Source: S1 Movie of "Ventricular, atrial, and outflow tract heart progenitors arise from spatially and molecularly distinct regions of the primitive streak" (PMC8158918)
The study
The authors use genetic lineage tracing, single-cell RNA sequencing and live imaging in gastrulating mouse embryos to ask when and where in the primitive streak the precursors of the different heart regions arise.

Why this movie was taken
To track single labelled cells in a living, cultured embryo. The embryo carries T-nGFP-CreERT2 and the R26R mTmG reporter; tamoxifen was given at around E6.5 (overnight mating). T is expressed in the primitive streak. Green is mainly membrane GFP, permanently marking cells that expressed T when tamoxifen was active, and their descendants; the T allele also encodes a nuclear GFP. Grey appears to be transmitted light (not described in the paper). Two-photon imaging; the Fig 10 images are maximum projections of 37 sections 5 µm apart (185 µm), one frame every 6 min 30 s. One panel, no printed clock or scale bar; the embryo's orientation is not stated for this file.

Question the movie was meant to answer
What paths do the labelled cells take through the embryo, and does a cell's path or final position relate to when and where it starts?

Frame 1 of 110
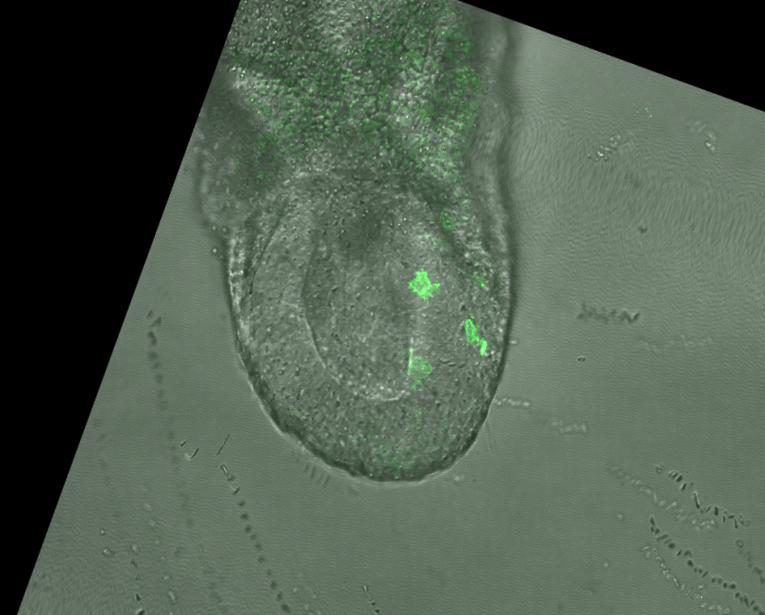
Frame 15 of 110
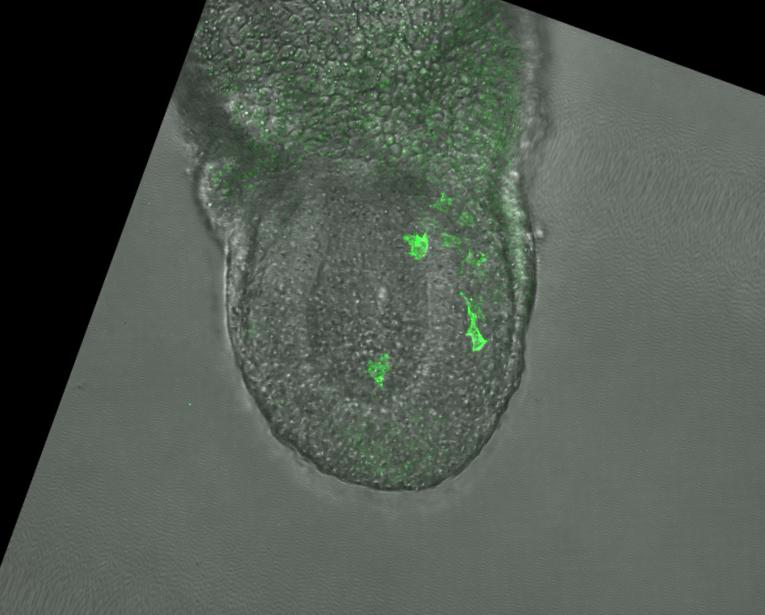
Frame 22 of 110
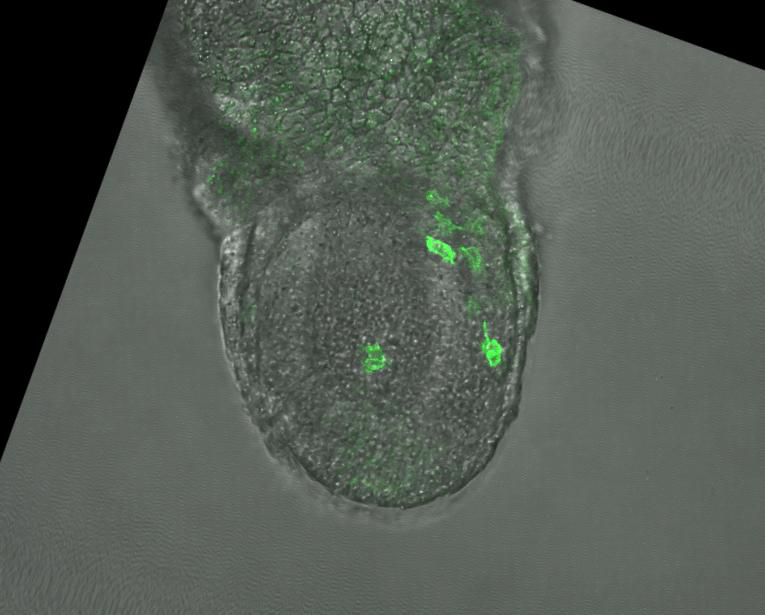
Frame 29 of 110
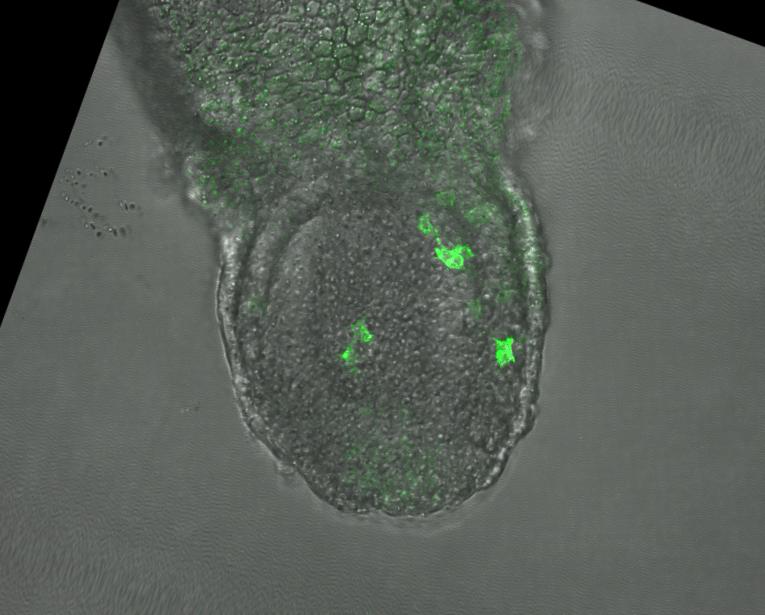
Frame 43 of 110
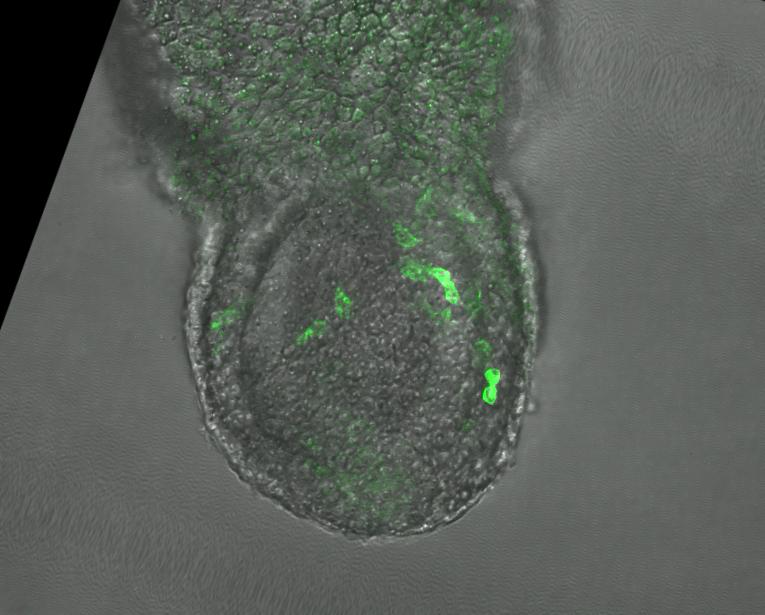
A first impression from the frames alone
After scaling for widening, the lower pair crosses much of the embryo while the upper group keeps its relative place. By eye, both groups begin about two-thirds of the way across the cylinder from the opposite wall. The upper group's descendants and neighbours end at about the same fraction, although they spread. The lower pair ends about one-fifth of the way across, as a compact one- or two-cell object. Its absolute distance to the opposite wall also shrinks, mostly before frame 29. The summary's statement that this distance stays constant therefore holds only for part of the movie. Uniform growth cannot carry two groups that share a starting fraction to such different ends. The pair may migrate persistently, lie in a different tissue layer, or sit on the other face of a rotating embryo. If it is migration, starting height along the cylinder, rather than side, would separate the routes. The main weakness is the loss of the group at frame 13, so its identity before and after is not secure.

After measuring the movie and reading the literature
Distal labelled cells move forward, proximal ones stay back
In one cultured mouse embryo, one labelled group that starts low near the node ends near the front while one group that starts higher keeps its relative place, which the authors already mark and describe in their own figure.

Two things could not be tested: the depth of the cells (no z-stacks) and tissue motion before frame 45. A third test, for active migration after frame 45, was inconclusive.

The mouse embryo forms its middle layer from cells leaving the primitive streak, and a few glow green here. The first reader noticed that two groups starting at the same relative position across the embryo end far apart, and asked whether starting height separates their routes. The count is one lower and one upper group in one embryo.

The observation holds. The lower group falls from 0.68 of the embryo's width to 0.43 by frame 44 and 0.20 at the end; the upper group starts at 0.67, reads 0.71 at frame 44, and the spreading cluster around it is centred at 0.70 at the end. The lower group's distance to the wall falls from 178 to 133 pixels by frame 29, rises to about 155, then falls to 115. Most of the later fractional fall is the embryo widening.

The loss at frame 13 is a minor worry: the signal fades, the upper group dims at the same moment, and the lower group returns at the same horizontal position one frame later.

Before frame 29 the lower group moves left while the upper group and right-edge cell move right, so drift is excluded. Rotation alone would need -30 degrees for the pair, +5 for the upper group and 0 for the node, though between frames 10 and 14 the node and pair shift together, so some rotation is likely there. After frame 45, tissue at the pair moves 67 of the pair's 119 pixels. The pair exceeds its surroundings by 27-60 pixels depending on settings, but three comparison tracks give residuals from -53 to +36. The movement is seen; whether the cells crawl or are carried is not settled.

The route is not new. Fig 10A labels the left side anterior and puts yellow arrows on these lower cells and red arrows on the upper cluster. The text says early distal cells migrate anteriorly along the midline and proximal cells go to posterior regions; Fig 11 models it. The 'width' is largely the anterior-posterior axis, and starting height separating the routes is the authors' conclusion. A 2025 light-sheet study from the same group agrees for distal mesoderm but finds that starting position does not strictly fix fate.

What is left is a caution: the figure does not separate tissue movement from cell movement, and this movie alone cannot.

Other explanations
1. PASSIVE CARRIAGE BY NON-UNIFORM TISSUE GROWTH. For: tissue at the pair moves 67 of 119 px after frame 45; the excess is within the range of some control residuals; the left cell moves with its tissue (predicted (154,305), seen (145,293)). Against: opposite movement of other labelled groups before frame 29; pair residual is negative in 9 of 9 settings. Likelihood as sole cause 35%.
2. ROTATION OR TILT. For: over frames 10-14 the fractions imply -18 degrees for the node patch and -12 for the pair, so most of that jump can be rotation; but the upper group gives only -2. Against: over frames 1-29 the implied angles are pair -30, upper +5, node 0 degrees, assuming a cylinder and front-surface points; similar depth of pair and upper group is inferred from frame 13 only. Node readings at frames 4, 7, 105 and 110 are unreliable. 10% as main cause.
3. DIFFERENT CELL AFTER FRAME 13. Against: gradual fade, same x on return, shared dimming; authors treat it as one progenitor. 5-10%.
4. WIDENING DENOMINATOR. After frame 29 distance goes 133 to 115 px while width goes 318 to 573, so most of the later fractional fall is widening. It does not explain the early 45 px loss or why the upper group keeps its fraction. Partial contributor.
5. DIFFERENT TISSUE LAYER (endoderm or axial). Not testable without z; the authors call it mesoderm. 15%.

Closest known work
Nearest: PMC8158918 (source, opened): same cells, same routes, same conclusion. Left as new: only numbers for width scaling and an inconclusive split between tissue motion and cell motion.
PMC12170898 (Abukar 2025, opened in part): same group, light-sheet; distal mesoderm migrated to more medial locations, consistent with Dominguez 2023 and Ivanovitch 2021; also finds initial position does not strictly fix fate and most tracked early proximal mesoderm went to LV/AVC, which speaks against a strict height rule.
PMC6450669 (Saykali 2019, opened in part): T-Cre; mTmG live imaging; global posterior-to-anterior, meandering path. Does not compare these two groups in the passages read.
PMC3704669 (Ichikawa 2013, opened in part): mesoderm migrates as individuals, no significant lateral/distal difference in that property, which does not favour a distal-specific behaviour.
PMC7695707, PMC4356145: search abstracts only.

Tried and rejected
Texture tracking before frame 45: weak match scores (often 0.2-0.3), not used. The method recovered a synthetic shift exactly in 3 of 3 noisy patches, but residuals of three other labelled tracks scatter from -53 to +36 px, so a pair residual of about -50 px is not proof of active migration. Node patch: unreliable at frames 4, 7, 105, 110 because it caught other green cells. Contrast-stretched green view of frames 10-15: uninformative, raw green contains the grey image. Splice/repeat check: frame differences never zero; brightness step and field shift at frame 45, likely a stage or focus reset; the tissue analysis was kept to one side of it.

